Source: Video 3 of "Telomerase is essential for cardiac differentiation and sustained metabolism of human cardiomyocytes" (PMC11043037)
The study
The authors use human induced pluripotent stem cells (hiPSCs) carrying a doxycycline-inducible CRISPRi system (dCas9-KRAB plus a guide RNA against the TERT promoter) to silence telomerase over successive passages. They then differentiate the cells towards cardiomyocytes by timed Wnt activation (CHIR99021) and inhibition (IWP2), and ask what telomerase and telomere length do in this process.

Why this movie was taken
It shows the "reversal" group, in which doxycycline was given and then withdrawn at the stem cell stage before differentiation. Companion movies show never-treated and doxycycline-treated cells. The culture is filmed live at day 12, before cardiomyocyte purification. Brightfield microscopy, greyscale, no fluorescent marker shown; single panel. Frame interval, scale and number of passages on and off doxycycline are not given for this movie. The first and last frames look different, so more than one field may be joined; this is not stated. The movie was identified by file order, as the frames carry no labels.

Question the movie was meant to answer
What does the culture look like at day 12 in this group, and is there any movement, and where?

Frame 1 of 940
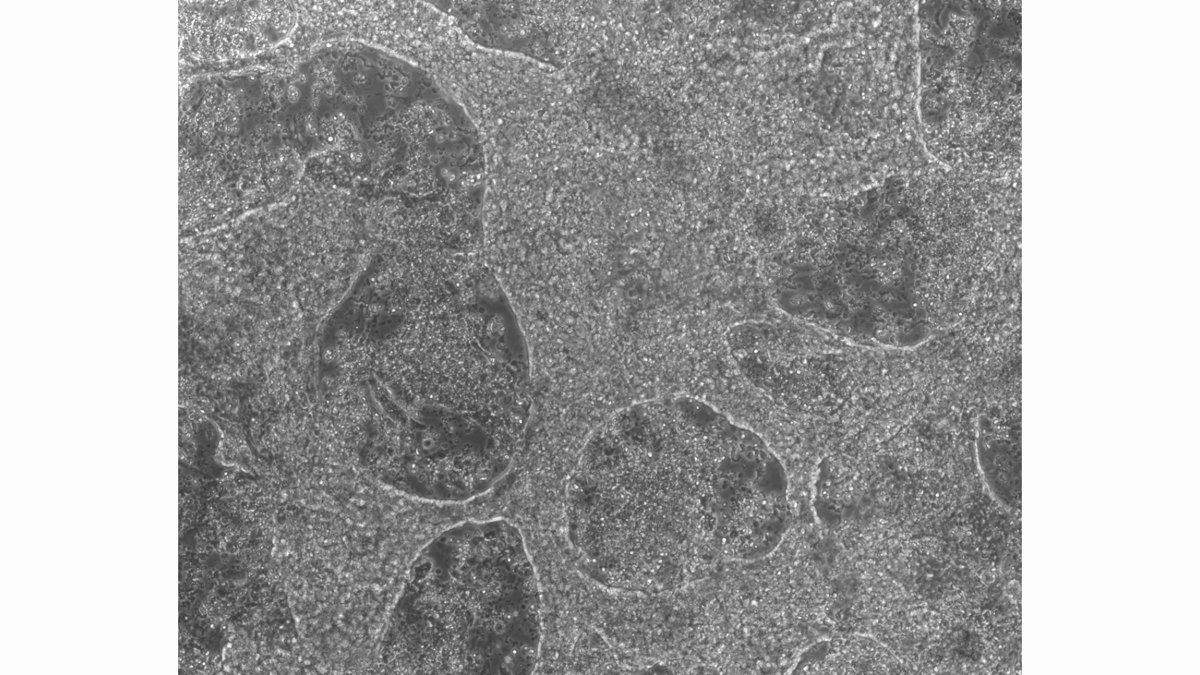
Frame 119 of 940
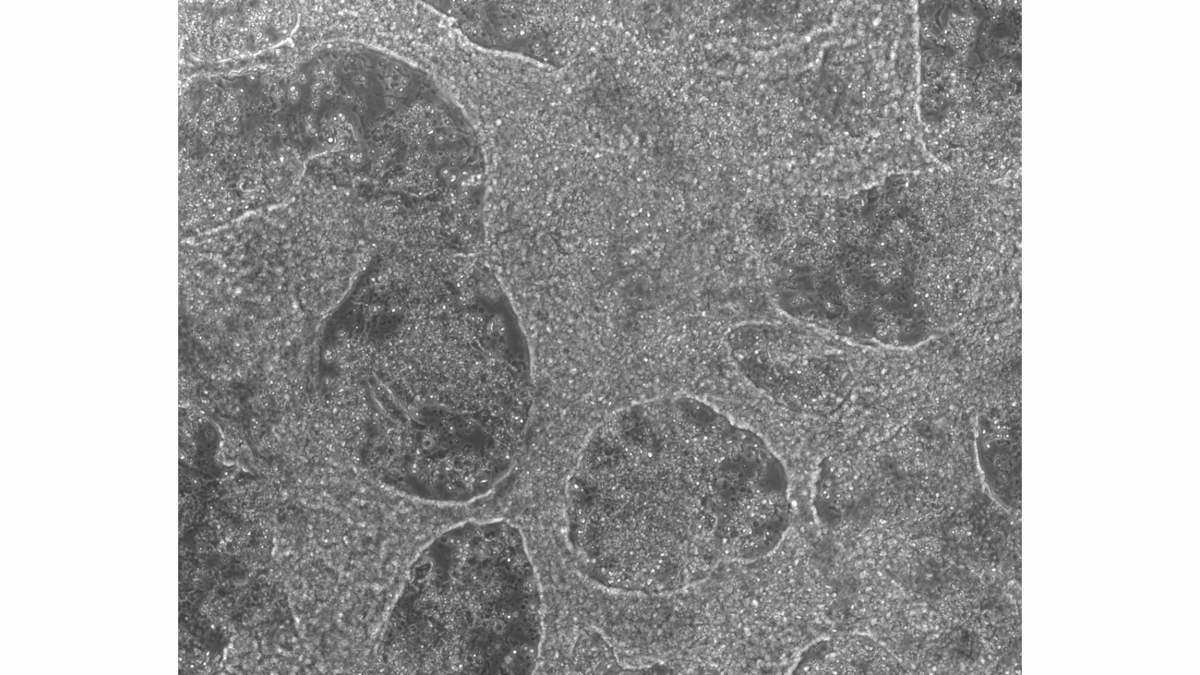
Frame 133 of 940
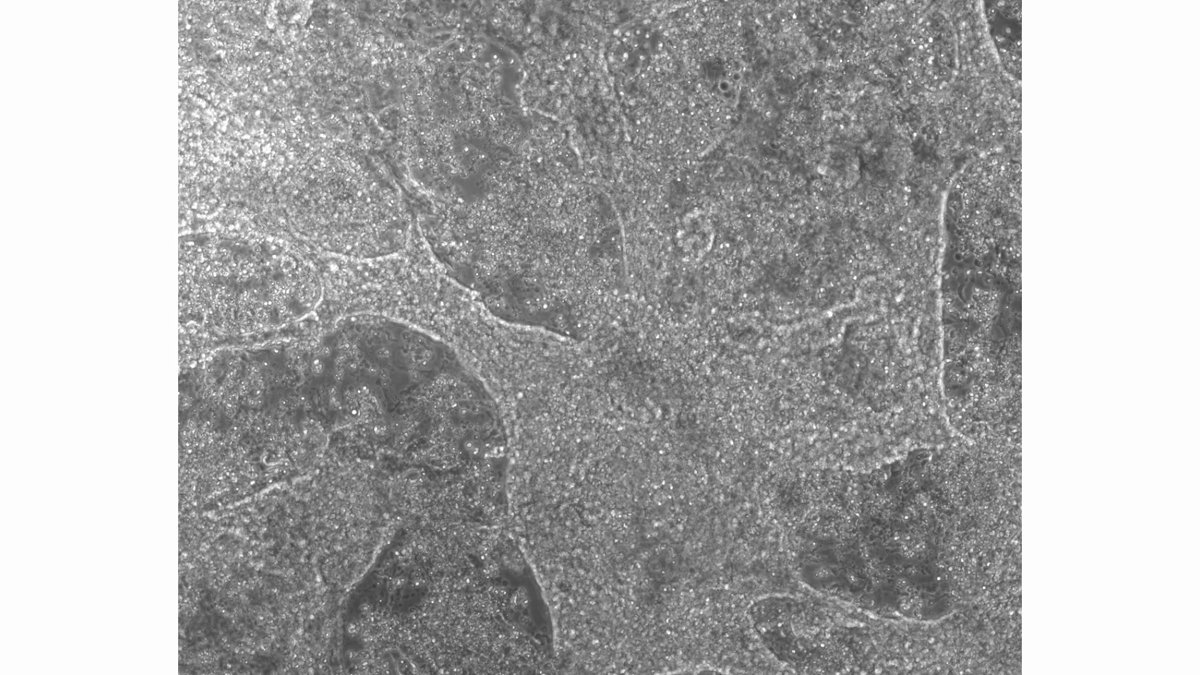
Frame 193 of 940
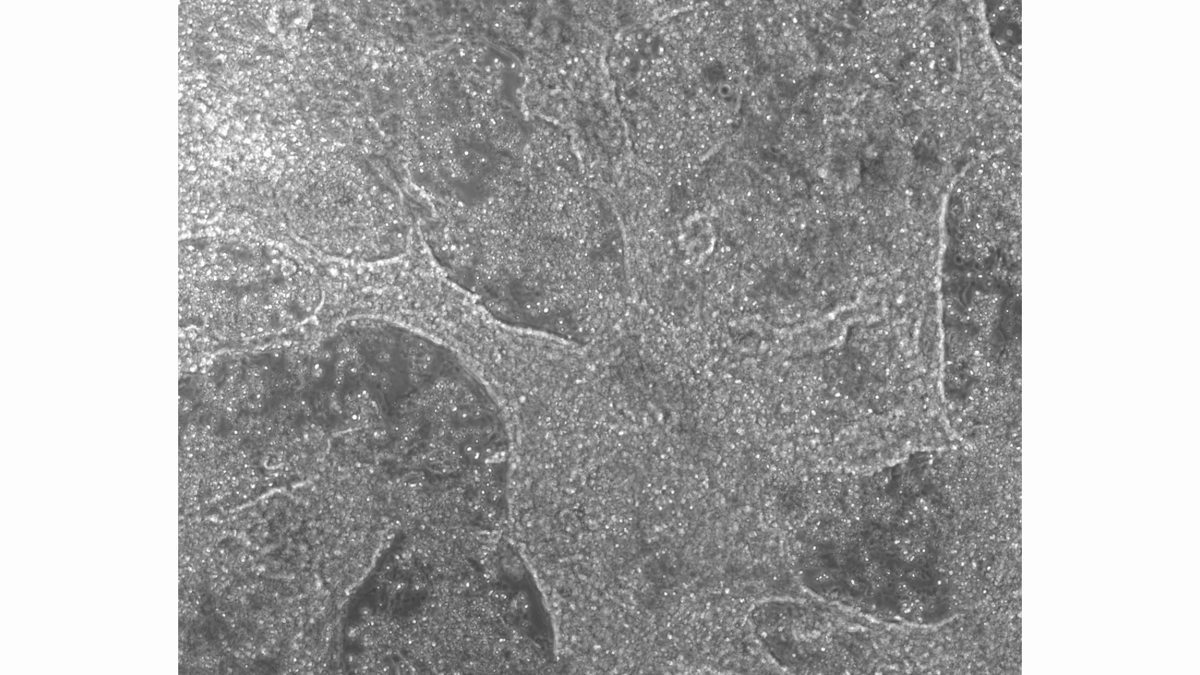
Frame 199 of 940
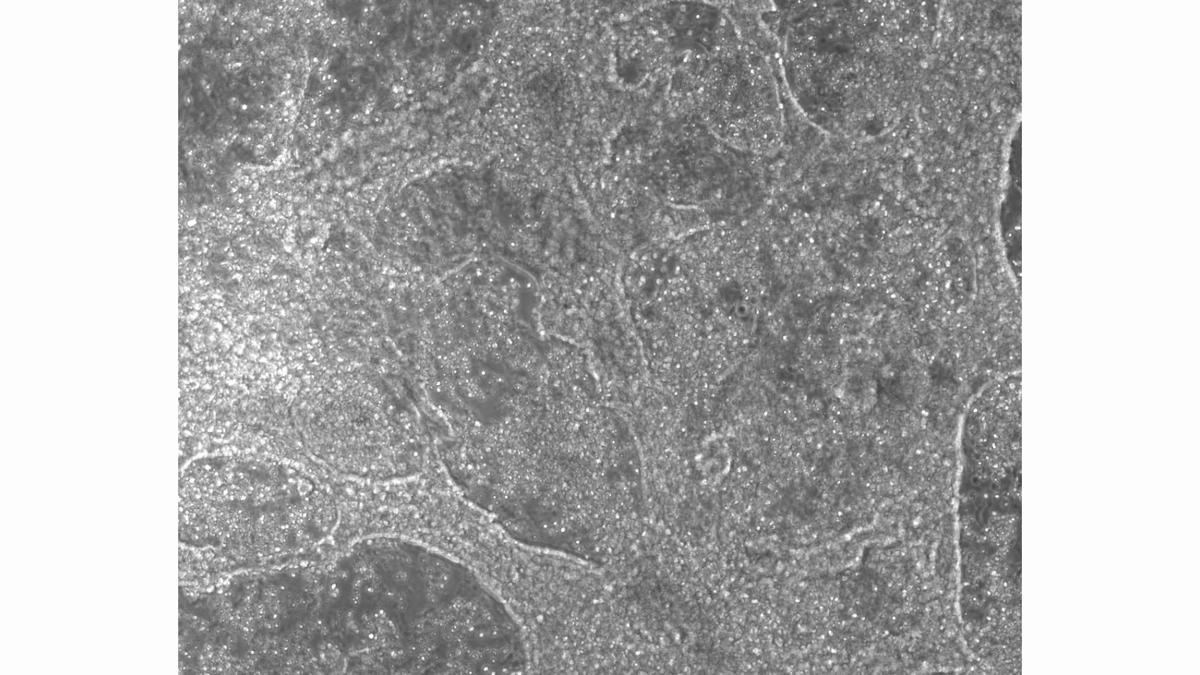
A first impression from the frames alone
One nearly unbroken rhythm links fields far apart. Noted quick phases (9, 33, 61, 85, 109; 230-304; 355-405; 539-613; 663-713; 763, 813, 838; 913, 936) mostly stay within about five frames of a single clock of roughly 25 frames, although the field was changed many times. Independent islands would usually differ in rate and phase. Inference: one pacemaker probably paces much of the patchy sheet through connected thick bands, and the openings do not isolate regions electrically. The dish moves do not reset it. The small phase offsets that differ between fields could be conduction delays. The timing comes from motion in the notes, not from electrical recording.

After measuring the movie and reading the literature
One heartbeat rhythm, delayed step by step across dish
In one dish of lab-grown human heart muscle, neighbouring views filmed in turn all keep one steady beat, but in the upper part of the filmed strip the squeeze arrives later and later, adding up to more than half a beat.

What cannot be tested comes first: this is a motion film of one culture, so electrical spread, the number of pacemakers and any telomerase effect remain open.

The first reader saw that beats in distant parts of this dish follow one clock, and inferred a common pacemaker. The shared clock holds. The film is a continuous tour of one sheet; its eleven resting views overlap and join into a strip about four views long. Tissue visible both before and after a pan makes the same movement in ten of ten pans, and resumes within a frame of where a 24.6-frame clock predicts. Those steps alone give 24.55 frames; no random phasing in a million draws did as well. Within single views the beat also repeats every 24.6 frames. Independent islands are very unlikely.

The reader's 25-frame clock fails: every shared patch would jump the same way. The likely reason is that the squeeze comes later further along the path, so the moving microscope met each beat a little late. Inside single images, where no clock is needed, the far side squeezes later in all six of fields 3-8, adding up to 17.5 frames, about 0.7 beat. Field 4 shows it best: bottom at frames 452 and 478, top at 460 and 484. Camera readout cannot do this, because panned tissue does not jump.

Against a simple wave over the whole strip, fields 0-2 show no forward lag (-4.1 and -0.1 frames) and less agreement among patches. The strip total varies from 13 to 23 frames by method. I therefore claim an entrained, unevenly conducting sheet with a delay zone, not a uniform wave. One pacemaker upstream is about an even bet; several entrained sources, or a wave circling the openings, remain possible. Motion timing can also depart from electrical timing.

The never-treated film keeps one clock in two of two testable pans, and its four fields show no growing lag by the same method (-2.2 frames). The short-telomere film has scattered twitches and could not be tested. One film per group allows no group comparison.

The paper uses the film only for better cardiomyocyte formation; its coupling figure covers day 60 cells without the reversed group. Slow pacemaker-driven waves in young sheets are known, as are stepwise delays in mixed cultures. This is a new case of a known kind. Wide-field voltage or calcium imaging of several day 12 wells per group would settle source, direction and speed.

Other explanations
(a) Independent islands with similar rates: shared tissue keeps phase in 10 of 10 pans and 0 of 1,000,000 random draws match. About 3%.
(b) One 25-frame clock with no spatial lag (the first reader's literal form): all ten same-tissue steps go one way at 25.2, and lags are seen inside single images. About 3%.
(c) Passive tugging from one beating area: fast-shortening foci occur in 10 of 10 analysed fields; tugging should not build up 17 frames of delay. Stretched neighbours do exist, so single-block times may be mechanical, especially in fields 0-2. About 7% as the whole story.
(d) Camera row readout or repeated frames: readout would make the same tissue jump when panned by 464-531 px; the steps are 0.5 frame or less. Repeats add jitter, not order. About 3%.
(e) Relaxation mistaken for contraction: signed shortening keeps the lag. About 5%.
(f) Re-entry round openings instead of a focal source: a lag near one beat permits it; no closed loop was filmed. About 15-20%, as a version of the same shared rhythm.
(g) Two or more mutually entrained sources: not separable here, about 25%, also compatible with the shared rhythm.
(h) A hidden cut of whole beats at a pan: cannot be excluded; moving images are present at the pans. It would not alter the lags inside single images.

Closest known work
Nearest: PMC5339708 (opened, passages). Stem-cell heart sheets on electrode arrays; a small pacemaking group spreads waves, stable for 20 min, about 35 mm/s at day 18, faster with age. Same: one rhythm spreading slowly through a young sheet. Left as new: only that it occurs, with a stepwise delay, in this telomerase-reversal culture, and that it can be read from a panned label-free film.
PMC7511828 (opened, passages): motion vectors with field potential; excitation crosses one way but contraction onset need not follow it, a direct caution here. One fixed view, replated cells.
PMC9299844 (opened, passages): complex motion on stiff plastic from neighbouring cells; supports the mechanical caution.
PMC6438583 (opened, passages): rat monolayers with many non-conducting cells; branching paths, local delays and blocks. Same kind of stepwise delay, by optical mapping.
PMC7210299 (opened, passages): activation maps of differentiating hiPSC sheets, uneven after transfer.
PMC7031392, PMC7070090 (abstract listing only): circulating waves in hiPSC tissue rings.

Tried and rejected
Plain frame differencing was unusable alone (repeated images, 30-frame compression pulses). Fast-phase picking by skewness gave a common period of 25.18 with vector strength only 0.73; same-tissue tracking showed it was stretched by spatial lag. Field 9 has 7 distinct images and is left out of activation timing. In fields 1-3, left-right lags of -5 to -11 frames came with weak correlation (0.6-0.75) and are not interpreted. My first claim of a lag along the whole strip is narrowed: fields 0-2 do not show it, and only fields 3-8 do inside single images. My by-eye statement on Video 1 was replaced by a measurement. Movie 1's first pan and 4 of 6 movie 2 pans could not be registered. No speed in mm/s: scale and true frame rate are not stated.

